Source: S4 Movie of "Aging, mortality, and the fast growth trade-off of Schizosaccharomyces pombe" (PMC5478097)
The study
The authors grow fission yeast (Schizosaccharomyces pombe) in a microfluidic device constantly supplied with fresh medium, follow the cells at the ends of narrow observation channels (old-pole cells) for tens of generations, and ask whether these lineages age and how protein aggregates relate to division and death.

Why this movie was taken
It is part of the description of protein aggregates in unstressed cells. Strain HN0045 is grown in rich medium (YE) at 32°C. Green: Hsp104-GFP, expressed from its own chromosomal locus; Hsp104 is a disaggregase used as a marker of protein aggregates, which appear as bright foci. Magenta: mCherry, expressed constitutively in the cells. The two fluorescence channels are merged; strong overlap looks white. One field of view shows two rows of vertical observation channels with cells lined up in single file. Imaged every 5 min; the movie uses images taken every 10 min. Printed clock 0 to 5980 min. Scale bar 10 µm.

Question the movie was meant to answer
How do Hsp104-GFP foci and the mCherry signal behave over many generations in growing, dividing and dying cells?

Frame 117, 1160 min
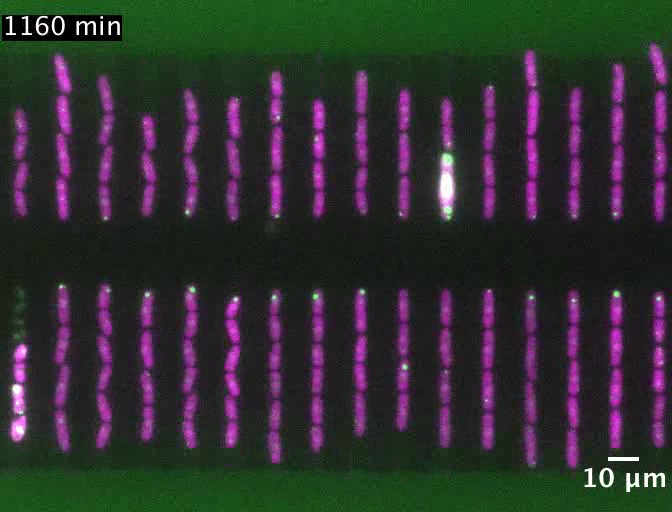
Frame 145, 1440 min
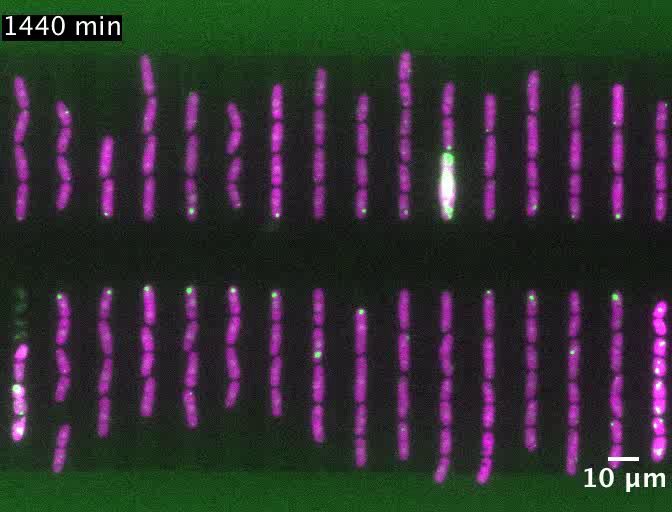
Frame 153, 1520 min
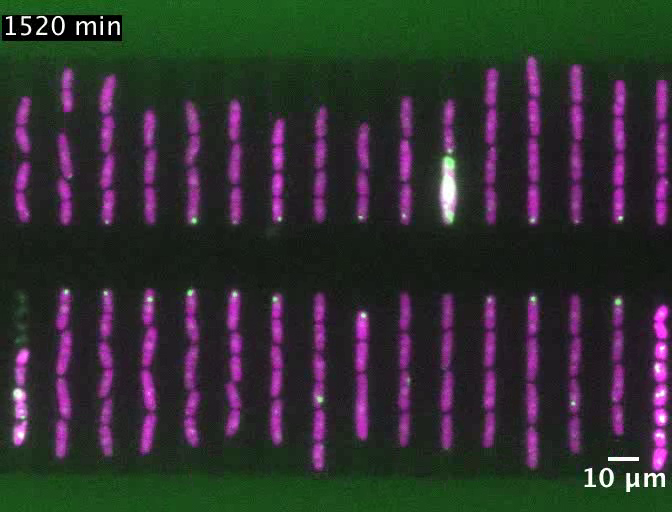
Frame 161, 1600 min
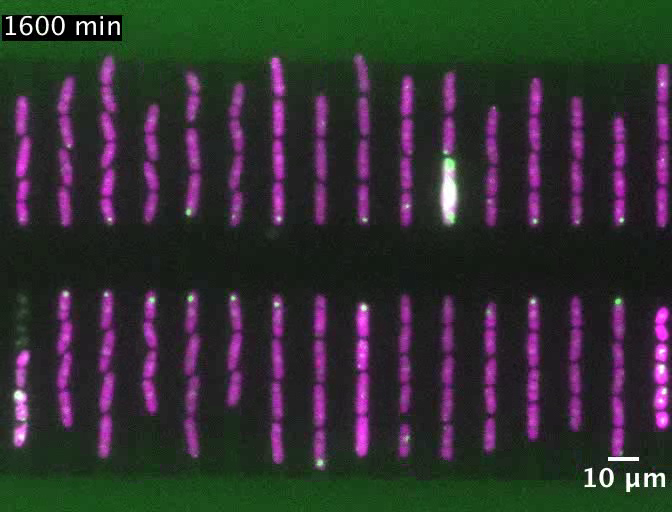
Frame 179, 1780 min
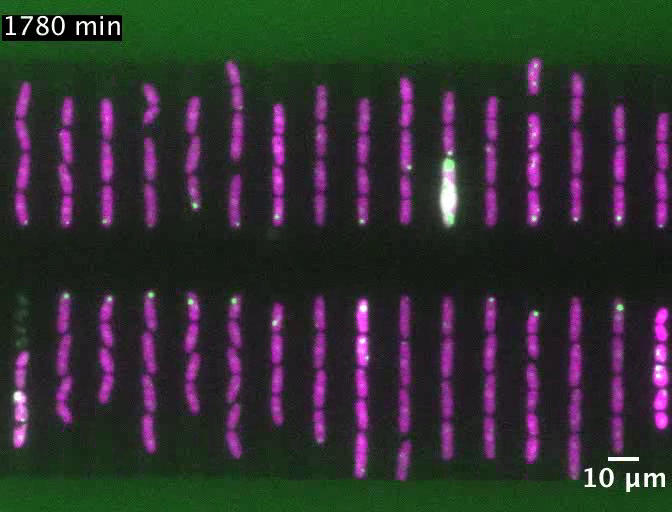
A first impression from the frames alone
Bright, slow-growing state appears almost together across one branch of relatives, with a sharp border to ordinary outer relatives. Seen: mCherry and small Hsp104 foci rise within about 100-250 min across several inner cells, while outer cells in the same channel keep ordinary signal and are shed. Established: neighbours in a file share recent ancestors. Inference: a heritable, delayed defect arose in one ancestor (mutation, chromosome missegregation, organelle or epigenetic loss) and showed only some generations later. A single aggregate passes to one daughter, so it cannot easily explain this. A nutrient gradient toward the closed end remains possible but is weakened by healthy adjacent files.

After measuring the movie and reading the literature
Related yeast cells fail together beside normal cousins
In 9 of the 12 channels that began to fail during the movie, a block of closely related yeast cells brightened together while cells further out stayed ordinary; the paper already reports such joint deaths and traces them to a common ancestor, and only the apparent two-division delay is left as a possible addition.

First, what could not be tested. The movie has no stress or nutrient reporter, no sequencing and no regrowth, and the 5 min images are not available, so the kind of defect the first reader proposes is untested.

What is seen: of 12 files that begin to fail during the movie, 9 show a bright inner block with ordinary cells still outside it. In the three named files inner cells measure 164-218 while the next cells outward measure 135-146. Three failures do not fit: upper 14 has no border, in lower 9 outer cells live on, and upper 5 loses its end without brightening.

Is the border a family boundary? In 8 of 9 files it follows a dark septum back to one division of the old-pole cell, about two rounds earlier. S5 repeats the block in 3 of 3 onsets, and in S3 affected cells lie among normal ones. In four files outer cells brighten while inner cells do not, or less so, and then wash out. A gradient toward the closed end is thus unlikely as the general cause. That blocks look 'inner' is probably because only old-pole branches are retained (inference).

Results against a strong reading: by eye every bordered block has four cells, but an automatic split gives four clearly in 7 of 12 events, a tie in 3 and three cells in 2; healthy files give four in 16% of frames. Early contrast passes the healthy 99th percentile in only 2 of 12 and falls below the 95th in 3. Two divisions cannot be told from about 230 min, and a channel of 6-7 cells hides larger branches. In lower 3 and lower 4 a long, delayed cell gave a bright bordered block that recovered, so brightness alone does not mean death.

The paper already makes the main point: siblings die together, mCherry and aggregates rise at onset, and the trigger lies in a common ancestor (Fig 6; S4 Fig F,G). Fig 4, same strain, shows aggregate inheritance only. The paper doubts DNA lesions as the main cause; the eLife study, the nearest independent work, favours rDNA instability for part of deaths and finds both sisters often affected.

Verdict: the observation holds for 9 of 12 failing files; ancestry is well supported, mechanism untested, and the core is in the source paper. What may be left is a roughly two-division latency and the recovering bright branches, both needing the authors' full image set or wider channels.

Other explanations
1. Nutrient or pressure gradient toward the closed end. For: retained blocks sit at the closed end. Against: fitted border position moves outward in 12 of 12 events including S5 (0.6-13.2 px/frame; upper 13 and S5 x611 are noisy fits); outer cells brighten first in 4 files; S3 mixing. No local-nutrient reporter, so not excluded in single cases. 0.05.
2. Retention: only branches containing the old-pole cell stay, so blocks look 'inner'. Compatible with the best explanation; fits the bright outer cells seen leaving. 0.85 as the reason for the geometry (inference).
3. One aggregate poisons its owner. Against: small foci appear in several cells while the large inherited focus stays in one (lower 4, lower 12); the paper finds aggregate load does not raise the chance of onset. 0.03.
4. Brightening is only a consequence of division delay. For: lower 4 (~288-336) and lower 3 (~222-250): one long cell brightened, gave a bordered bright block and recovered. Against: terminal blocks brighten over several dividing cells with many foci. 0.1 as full cause.
5. 'Four' reflects channel length (6-7 cells) and the depth at which I could see a border. Partly true: eight-cell branches would show no border. 0.4 as a major contributor to the apparent regularity.
6. Focus or display artefact: neighbours in the same frame do not change. <0.02.

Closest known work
Nearest: PMC5478097 (source, opened): same joint death and same common-ancestor reading; it counts divisions after the kink. Left as possibly new: the border traced to a septum before onset, a two-division interval, and bright branches that recover.
PMC5332158 (eLife 2017, opened): last siblings of dying cells: 66% never divided, 14% divided once and died, 20% lived; rDNA instability proposed. Only the last sibling is followed.
PMC5597794 (authors' commentary, passages read): sudden onset regardless of aggregate load, cue unknown.
PMC3380822 (abstract only): aneuploid fission yeast stay viable for a time; a possible mechanism, untested.

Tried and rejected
Fixed-depth border: rejected, the border moves outward. Brightness as a death marker on its own: rejected, lower 3 and lower 4 branches recover. A sharp onset time from a 99% threshold: failed for 5 of 9 events. A uniform four-cell count: weakened by the automatic test (7 clear, 3 ties, 2 against, of 12; windows were chosen after looking, and weak internal minima split cells). Automatic tracing failed or mis-jumped in lower 8, lower 4 and lower 2 in one run each. S3 segmentation gave weak contrast. Seven literature searches found no closer match, but they cover titles and abstracts only.

